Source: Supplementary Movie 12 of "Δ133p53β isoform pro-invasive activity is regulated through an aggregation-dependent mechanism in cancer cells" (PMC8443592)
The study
The authors examine Δ133p53β, a shortened isoform of p53, in human cancer cells, and ask how its state in the cell and its activity relate to the proteins it binds, including the p53 relative ΔNp63α.

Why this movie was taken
It is one of three fluorescence recovery after photobleaching (FRAP) movies. H1299 lung cancer cells, which lack endogenous p53, were transfected with wild-type Δ133p53β-EGFP together with mCherry-ΔNp63α and imaged live by confocal microscopy 24 h later. Companion movies show EGFP alone and Δ133p53β-EGFP alone. Single panel; green appears to be the EGFP signal, and no red mCherry signal is visible in the frames supplied. Methods: 5 s of pre-bleach imaging, then five 1 s passes of full-power 488 nm laser on an oval nuclear region 3 µm in diameter, then 30 post-bleach frames. The file has 40 frames of 512 x 512 pixels; the exact frame interval is not stated, and no clock, scale bar or labels are visible.

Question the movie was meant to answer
How does the green signal in and around the bleached region behave over time when both proteins are expressed?

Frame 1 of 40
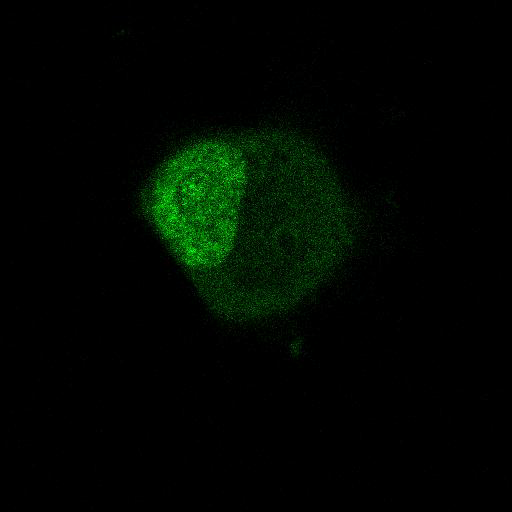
This H1299 cell has made a fluorescent pool of Δ133p53β-EGFP and holds most of it in the nucleus, which shines well above the dim, evenly filled cytoplasm. Δ133p53β lacks the p53 N-terminus and the start of the DNA-binding domain, and its β tail replaces most of the oligomerization domain. The truncated fold is probably unstable, so the protein may stay soluble, bind partners or self-associate into aggregates. ΔNp63α, a largely nuclear transcription factor, is the co-expressed partner, but its mCherry signal is not shown, so its presence here rests on the transfection.

Within the nucleus the isoform is finely mottled, with a thin, darker ring around a brighter-speckled interior that is probably a nucleolus. I see no large, discrete aggregates in either compartment, although small oligomers would be invisible at this resolution. The rounded gap in the cytoplasm is probably a vesicle or vacuole that excludes the protein.

No bleached patch is evident, which fits the pre-bleach baseline. Bleaching will destroy EGFP fluorescence in a small nuclear area without removing the protein. Unbleached molecules must then move in for the signal to return: freely diffusing protein should refill it fast, while bound or aggregated protein should leave a lasting dark area.

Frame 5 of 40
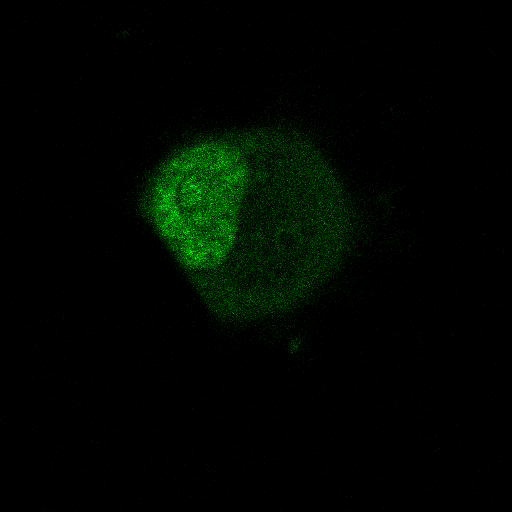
The Δ133p53β-EGFP pool keeps its distribution over this interval: the nucleus holds its excess over the cytoplasm, no aggregates form, and no bleached patch has appeared, so this is still baseline. Nucleus and cytoplasm both dim steadily by about 7%. A fall shared equally by two compartments argues against export or degradation of the nuclear protein; EGFP bleaching, or slipping into a reversible dark state, under the imaging light is more likely.

The dark ring around the brighter interior recurs in the same part of the nucleus, which supports a real nuclear structure, probably a nucleolus, that the isoform partly avoids at its edge. The coarser mottling also persists, notably the brighter zone beside that ring and the one at the nuclear pole nearest the cell's flat edge, so it is probably partly chromatin organization, while much of the finest grain changes from frame to frame as noise.

A constant pattern does not mean immobile molecules: Δ133p53β could be exchanging quickly in and out of these regions, and only the bleach can separate that from stable binding.

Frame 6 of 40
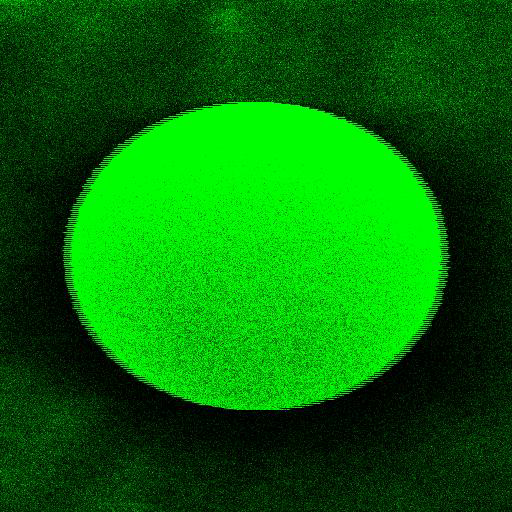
The bleach has begun: full-power 488 nm light is exciting Δ133p53β-EGFP so strongly in the chosen nuclear oval that the detector saturates, so the glare is not new protein or cell swelling. The field has probably zoomed in on the nucleus, so its scale and brightness cannot be compared with the baseline.

EGFP is probably being destroyed even during this pass, because its emission weakens from the first-scanned side to the last, if scanning runs top to bottom. The flanks stay brighter than the middle, as expected if unbleached molecules keep entering from outside.

The nucleoplasm just outside the oval is also darker than farther away, especially beside and below it. This could mean that mobile Δ133p53β-EGFP is exchanging with the bleached zone and depleting its surroundings, which would argue against a fully immobile pool. Stray bleaching light or detector overload could contribute, so the post-bleach frames must decide.

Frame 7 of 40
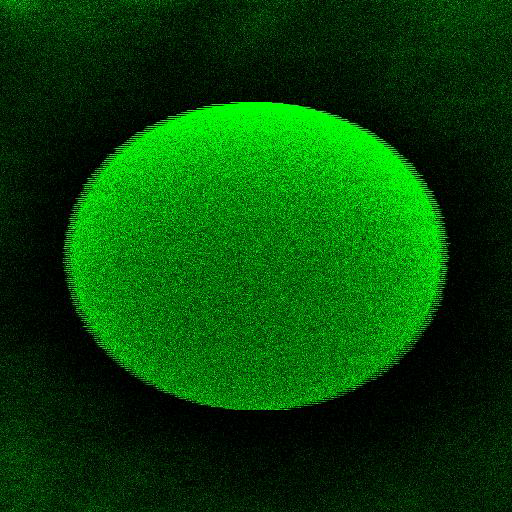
The second bleaching pass is destroying much of the remaining fluorescent Δ133p53β-EGFP in the nuclear oval: emission that saturated the detector one pass ago is now well below saturation across the middle. The oval still outshines its surroundings only because full-power light is exciting it.

The loss is uneven. The centre is dimmest, while the rim stays brighter, especially along the upper and right edges. Unbleached molecules entering from the surrounding nucleoplasm and being bleached on their way inward would probably give this gradient.

Outside the oval, the dark zone now also covers the nucleoplasm above it, and more distant areas have dimmed too. If scanning runs top to bottom, that upper area is recorded before the beam reaches the oval in this pass, which weakens detector overload as the explanation. Exchange of mobile Δ133p53β-EGFP with the bleached zone fits better, although bleaching by scattered or out-of-focus light could also contribute. The frame cannot show whether ΔNp63α affects that mobility.

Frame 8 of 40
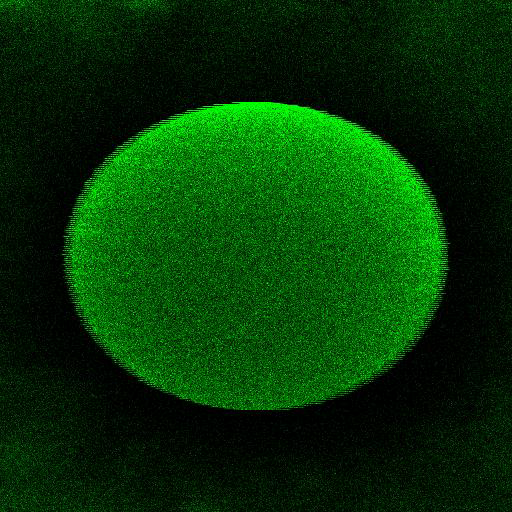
The third pass removes more fluorescent Δ133p53β-EGFP from the oval, but the loss is slowing: the interior dims only modestly compared with the steep drop from saturation one pass earlier. Bleaching is probably approaching a balance with the arrival of fresh molecules, although EGFP recovering from reversible dark states, or plain depletion of a fixed pool, would also slow the decline.

The rim still outshines the centre, most strongly along the upper and right edges, though its saturated band has thinned. An immobile pool under even illumination should fade uniformly, so continued entry from the nucleoplasm fits better; a lower light dose at the edge could explain part of this.

Outside, the depleted zone has spread a little and the nucleoplasm around it is dimmer, as expected if a mobile pool is draining into the bleached area, with stray bleaching possibly contributing. How much is mobile, and what ΔNp63α does to it, remains open until recovery.

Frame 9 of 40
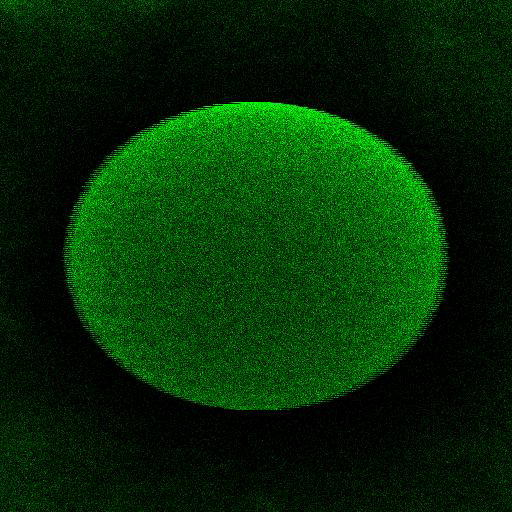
The fourth pass takes a smaller share of the fluorescent Δ133p53β-EGFP than the earlier ones did, and takes it evenly: the oval's centre and its brighter rim each lose about a sixth of their emission. The rim-to-centre difference established over the first passes is therefore being maintained. Continued entry of unbleached molecules that are bleached on their way inward could hold this profile while the whole supply runs down. A lower light dose at the rim alone explains it less easily, because a fixed pool at the rim should then lose a smaller share per pass than the centre.

The nucleoplasm just outside the oval fades by a similar share, and so do the more distant areas, so the dark zone keeps its shape rather than advancing. A local mobile pool being drawn down as one, inside and out, would fit. Scattered bleaching light, EGFP shuttling through dark states, or a change in detection common to the field could also contribute.

If the surrounding pool really is being depleted, later recovery may stay incomplete even for fully mobile protein, so a shortfall alone would not prove binding to ΔNp63α or aggregation.

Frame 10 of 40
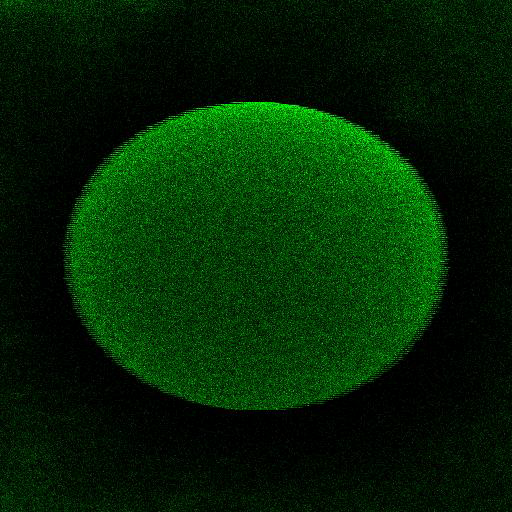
The fifth and, by the stated protocol, last pass removes roughly another seventh of the fluorescent Δ133p53β-EGFP, in the oval's centre and rim alike, while the nucleoplasm outside loses a similar share. The loss per pass keeps shrinking but has not stopped, so the centre has not reached a floor. Bleaching still outruns the arrival of fresh molecules, or of EGFP returning from dark states, and the nuclear pool around the oval keeps being run down with it.

The upper and right rim still emits most. Every line waits about one pass between exposures, so scan order alone should not favour it if the protein were fixed. With mobile protein, the leading edge would meet fresh molecules first and later lines would scan through nucleoplasm just depleted; a larger reservoir on that side or uneven illumination could also contribute.

Steady emission here reflects protein under bleaching light, not recovery, and says nothing specific about ΔNp63α.

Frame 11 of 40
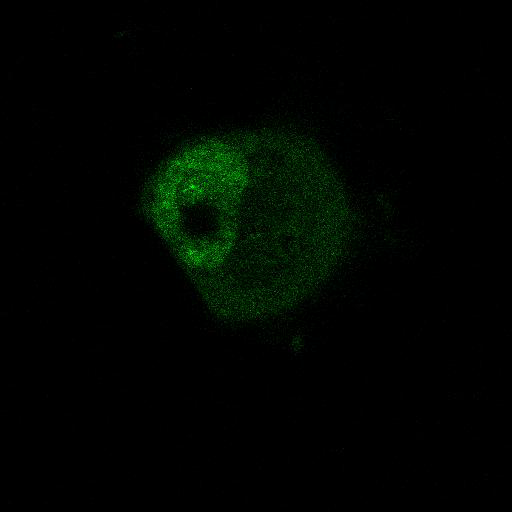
The bleach has left a nearly black hole in the Δ133p53β-EGFP pool, just beside the probable nucleolus. Its centre keeps about 5% of its earlier brightness and is darker even than the cytoplasm, while the rest of the nucleus still shines well above the cytoplasm. Nuclear protein has therefore not yet refilled a spot about 3 µm wide. Free EGFP would be expected to cross that distance within about a second, so part of this pool is probably slowed by large complexes, binding or self-association. The delay before this frame is unknown, though, and one frame cannot separate slow from immobile.

The loss reaches far beyond the hole. The nucleus as a whole has lost about a third of its signal since the baseline: the nucleoplasm bordering the hole keeps only half to two thirds of it on every side, and the far parts about four fifths, whereas the cytoplasm has lost only about a tenth. This graded, mainly nuclear loss is what a mobile fraction draining through the beam would leave, although stray bleaching light would also fall off with distance. A substantial reservoir still remains to feed recovery. Whether ΔNp63α affects the slowing needs the comparison with Δ133p53β-EGFP alone.

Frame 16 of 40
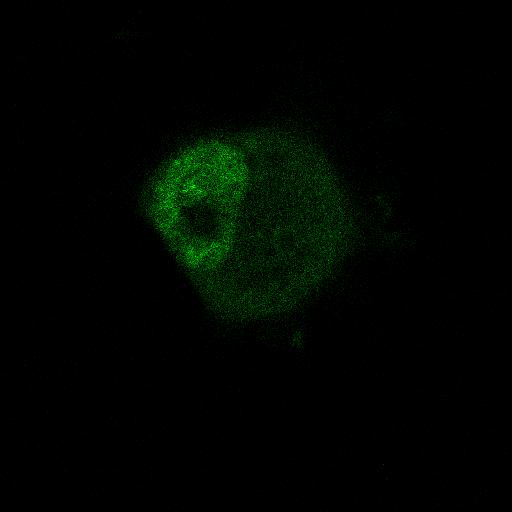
Unbleached Δ133p53β-EGFP is clearly entering the bleached area: its centre more than triples, from about 5% to about 18% of its pre-bleach brightness within five frames, while the distant nucleoplasm hardly changes. The spot still stays far darker than the surrounding nucleus. The filling is gradual, with no sudden jump, so a real part of this nuclear pool is mobile. New synthesis would be too slow to explain it. EGFP returning from reversible dark states, a known contributor to early recovery in such experiments (PMC4169462), could supply some of it, because the nucleus as a whole also brightens slightly.

The centre gains at least as much as the margin. Protein is therefore not creeping in only from the edge; exchange throughout the spot, movement in from above and below the focal plane, or returning EGFP could each lift the centre.

Five baseline frames in 5 s suggest about 1 s per frame. If that rate holds after the bleach, recovery is slower than expected for free diffusion, so many molecules are probably held back by binding, large complexes or self-association. The bright nuclear poles and the speckled probable nucleolus persist, so a fluorescent reservoir remains. Whether ΔNp63α speeds or slows this exchange cannot be told from this cell alone.

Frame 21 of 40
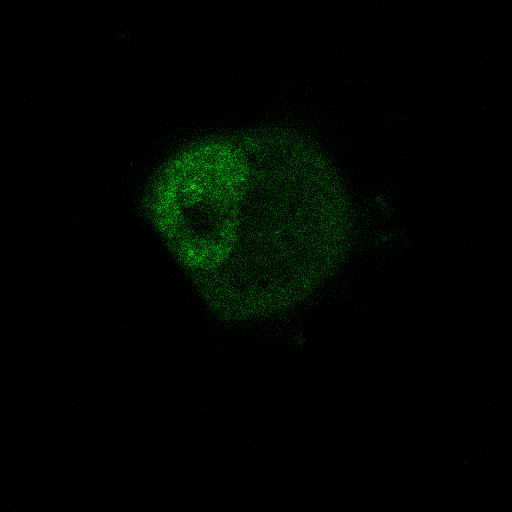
Refilling of the bleached area by Δ133p53β-EGFP slows after its quick start. The centre holds what it gained, at just under a fifth of its pre-bleach brightness and about two thirds of the cytoplasm's, without a clear further rise over these five frames. The margin of the hole still fills a little, by a similar amount on every side, so protein is probably diffusing inward from the whole surrounding nucleoplasm rather than from one pole. A quick early component followed by a slower one could mean a small, more mobile fraction with a larger pool that exchanges slowly, or an early contribution from EGFP leaving dark states.

Supply is not the limit, because the surrounding nucleus stays well above the hole. Most of the missing fluorescence has still not returned, so much of this pool is probably held in slow assemblies or long-lived binding, below the resolution of discrete foci. The speckled probable nucleolus beside the hole also keeps its pattern, so nuclear movement is not hiding recovery.

With ΔNp63α co-transfected, then, the isoform is not freely mobile, though it is not fully fixed either.

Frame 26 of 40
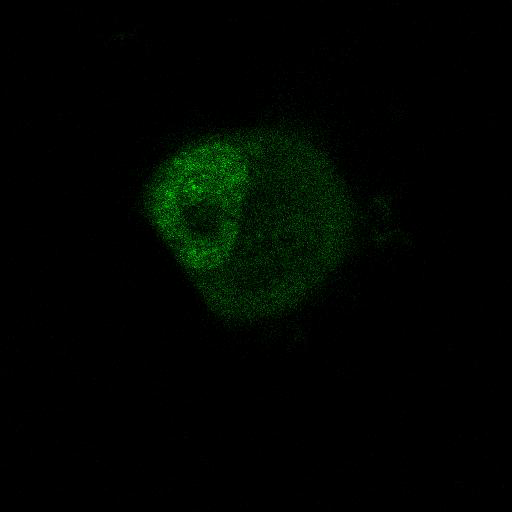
Δ133p53β-EGFP keeps moving into the bleached area. Its centre rises again, to roughly a quarter of its pre-bleach brightness, and now nearly matches the cytoplasm; the margin fills further too. Individual frames flicker, but the gain stands out when frames are averaged, and equal-sized patches of cytoplasm show no such rise. The far nucleus meanwhile dims slightly while the nuclear total holds steady. This points to fluorescent protein moving within the nucleus from the unbleached reservoir into the hole, rather than to EGFP simply recovering from dark states.

This is the 16th post-bleach frame, about 15 s after the first if frames are 1 s apart, and the spot has not reached half of its earlier brightness. Slow diffusion with repeated binding, large complexes, or a fraction that does not exchange could each cause that. The EGFP-alone companion also keeps a dark bleached patch for this long, over a structure that was dim beforehand, so slow filling in this setup cannot be assigned to the isoform's self-association alone.

A freely mobile fraction could be under-represented, because it would have wandered through the beam during the 5 s bleach. ΔNp63α's level in this cell is unseen.

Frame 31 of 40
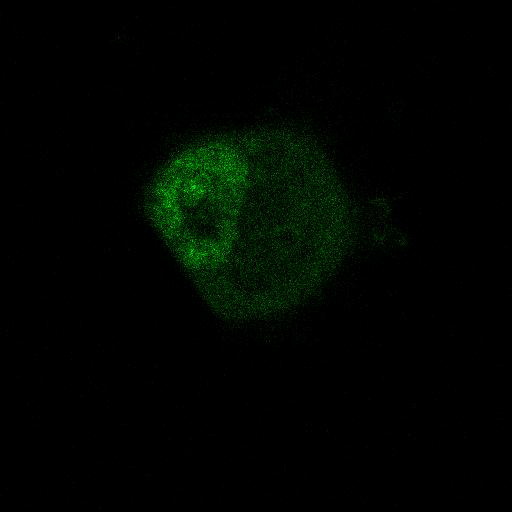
The slow influx of Δ133p53β-EGFP continues. The centre of the bleached area gains a little more, on average about 3% of its pre-bleach brightness over these five frames, and the hole becomes smaller and less sharply outlined as its margin fills from all sides. The step is close to the frame-to-frame flicker when single frames are compared, but it extends the rise of the earlier intervals. The centre is now about as bright as the cytoplasm and remains far below the surrounding nucleus. A mobile or slowly unbinding fraction is therefore still exchanging with the reservoir, while much of the bleached protein stays where it was.

The hole also keeps its place beside the speckled probable nucleolus, and the coarse brightness pattern around it persists. The isoform is thus not flowing as a body; single molecules are more likely exchanging within a stable nuclear landscape of chromatin and nucleolus, with part of the pool held in slow complexes. Laser damage could have altered the bleached site. How far ΔNp63α sets the size of the mobile fraction cannot be judged from this cell.

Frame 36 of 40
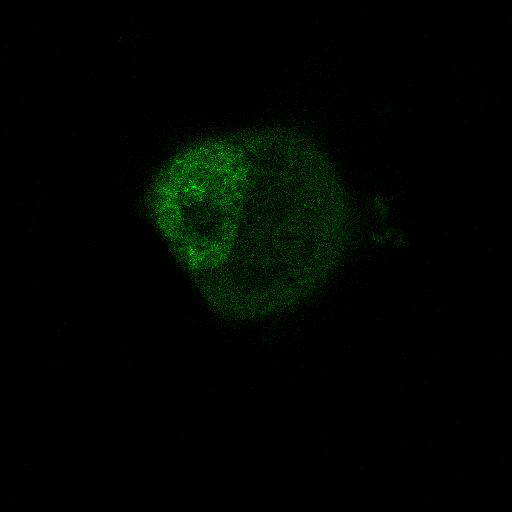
Δ133p53β-EGFP still enters the bleached area, ever more slowly. The centre edges up to nearly 30% of its pre-bleach brightness and is now level with or slightly above the cytoplasm, while the margin and outline barely change. The approach to a plateau is gradual, so a mobile fraction is probably coming into balance with a depleted reservoir, and a larger fraction is either fixed or exchanging over longer times than the movie has covered.

About 25 s have passed if frames are 1 s apart. In other cells p53 binds DNA only transiently, on a scale of seconds (PMC5567047), so ordinary p53-like DNA binding should have given more recovery by now. Δ133p53β moreover lacks part of the DNA-binding domain, and in H1299 cells it does not bind DNA strongly but associates with chaperones and aggregates at high expression (PMC12422735). Small assemblies or chaperone-containing complexes therefore fit the slow part better than stable chromatin binding.

If ΔNp63α is present in this cell, it has not made the whole pool mobile, and it could even be part of the slow complexes: the two proteins co-precipitate through co-aggregation in that other study.

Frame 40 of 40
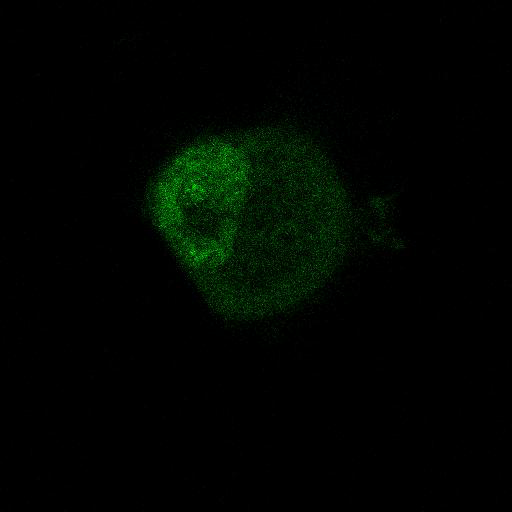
Δ133p53β-EGFP ends the movie partly exchanged. In this last interval the centre of the bleached area gains almost nothing further and settles near 30% of its pre-bleach brightness, just above the cytoplasm. Its ragged edge comes and goes with the flicker. The surrounding nucleus is still more than twice as bright, so fluorescent protein remains available.

Set against that reduced reservoir, the spot has regained about a third of the share it lost, with a half-time of roughly ten frames for the part that returned, or about 10 s at 1 s per frame. Over the same period the far nucleus dims by about 5% while the cytoplasm stays level, as expected if the fluorescence moves within the nucleus into the hole. A mobile fraction therefore exists, and the rest is immobile or very slow on this timescale, probably through self-association or long-lived complexes too fine or too evenly spread to show as discrete foci.

A dark patch that persists is not proof of such assemblies, however. In the EGFP-alone companion the bleached patch also regains only about a third of its lost share, although it lies over a structure that was dim beforehand. ΔNp63α could be keeping the isoform out of foci or joining its complexes; its own signal in this cell is needed to decide.

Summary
This H1299 cell concentrates Δ133p53β-EGFP in its nucleus, finely mottled and without large aggregates, over a dim, even cytoplasmic pool. Times assume about 1 s per frame. Over frames 1–5 (0–5 s) the distribution holds steady while nucleus and cytoplasm dim together by about 7%. In frames 6–10 (about 5 s) five laser passes destroy EGFP in the nuclear oval. The loss per pass shrinks but does not stop, and from the fourth pass centre, rim and surrounding nucleoplasm fade by similar shares. Frame 11 shows a nearly black hole beside the probable nucleolus, in a nucleus that has lost about a third of its signal.

Over the next half minute, unbleached protein enters slowly and incompletely. The centre rises from about 5% of its pre-bleach brightness (frame 11) to 18% (frame 16), roughly a quarter (frame 26) and about 30% (frame 40), when it is just above the cytoplasm. The far nucleus dims by about 5% meanwhile and the cytoplasm stays level, so fluorescence is probably moving within the nucleus into the hole. Part of the pool moves; the rest is probably held by self-association or long-lived complexes.

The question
After bleaching, Δ133p53β-EGFP recovers slowly and partially. Relative to the reduced reservoir around it, the bleached area regains about a third of the share it lost, with a half-time of roughly ten frames for the part that returns. The centre fills together with the margin, and the rise slows toward a plateau. The nucleus dims during the bleach, most strongly next to the hole, and stays well above the bleached area to the end.

The descriptive question is answered for this one cell, apart from the true frame interval. The effect of ΔNp63α is not: its signal is unseen. In the Δ133p53β-EGFP-alone companion the isoform forms bright foci, and the bleached focus regains only about an eighth of its lost share, so a foci-free, more exchanging pool accompanies ΔNp63α co-transfection here. In the EGFP-alone companion the bleached patch also stays dark and regains only about a third of its lost share, so incomplete filling alone does not show aggregation. Each is one cell, bleached over a different structure.

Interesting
The whole nucleus dims between frames 1 and 11 more than the cytoplasm does (far nucleus by about a quarter, cytoplasm by about 15%). A mobile nuclear fraction may have drained through the beam, with slow supply from the cytoplasm, so the recovery curve could understate mobility. Confidence is moderate, since stray light could contribute. Repeated bleaching at one nuclear spot (FLIP), with a fixed-cell control, would test it.

Slow exchange occurs without visible foci (frames 1 and 40). Δ133p53β may form small or evenly spread assemblies that counting foci would miss. Elsewhere it does not bind DNA strongly, associates with chaperones, and co-precipitates with ΔNp63α by co-aggregation (PMC12422735), so ΔNp63α could be part of such assemblies. The slowness is fairly certain, the assemblies less so, because EGFP alone also fills incompletely here. Native gels, fluorescence correlation spectroscopy and an aggregation-resistant ΔNp63α mutant would test this.

A dark ring with a speckled interior persists beside the hole (frames 1, 11 and 26), probably a nucleolus whose edge excludes the isoform while its interior retains some. Retention there could reflect nucleolar storage of misfolded protein; other nuclear proteins accumulate in nucleoli after heat shock (PMC6570483). Confidence is low to moderate. A nucleolar marker and FRAP inside the structure would test this.

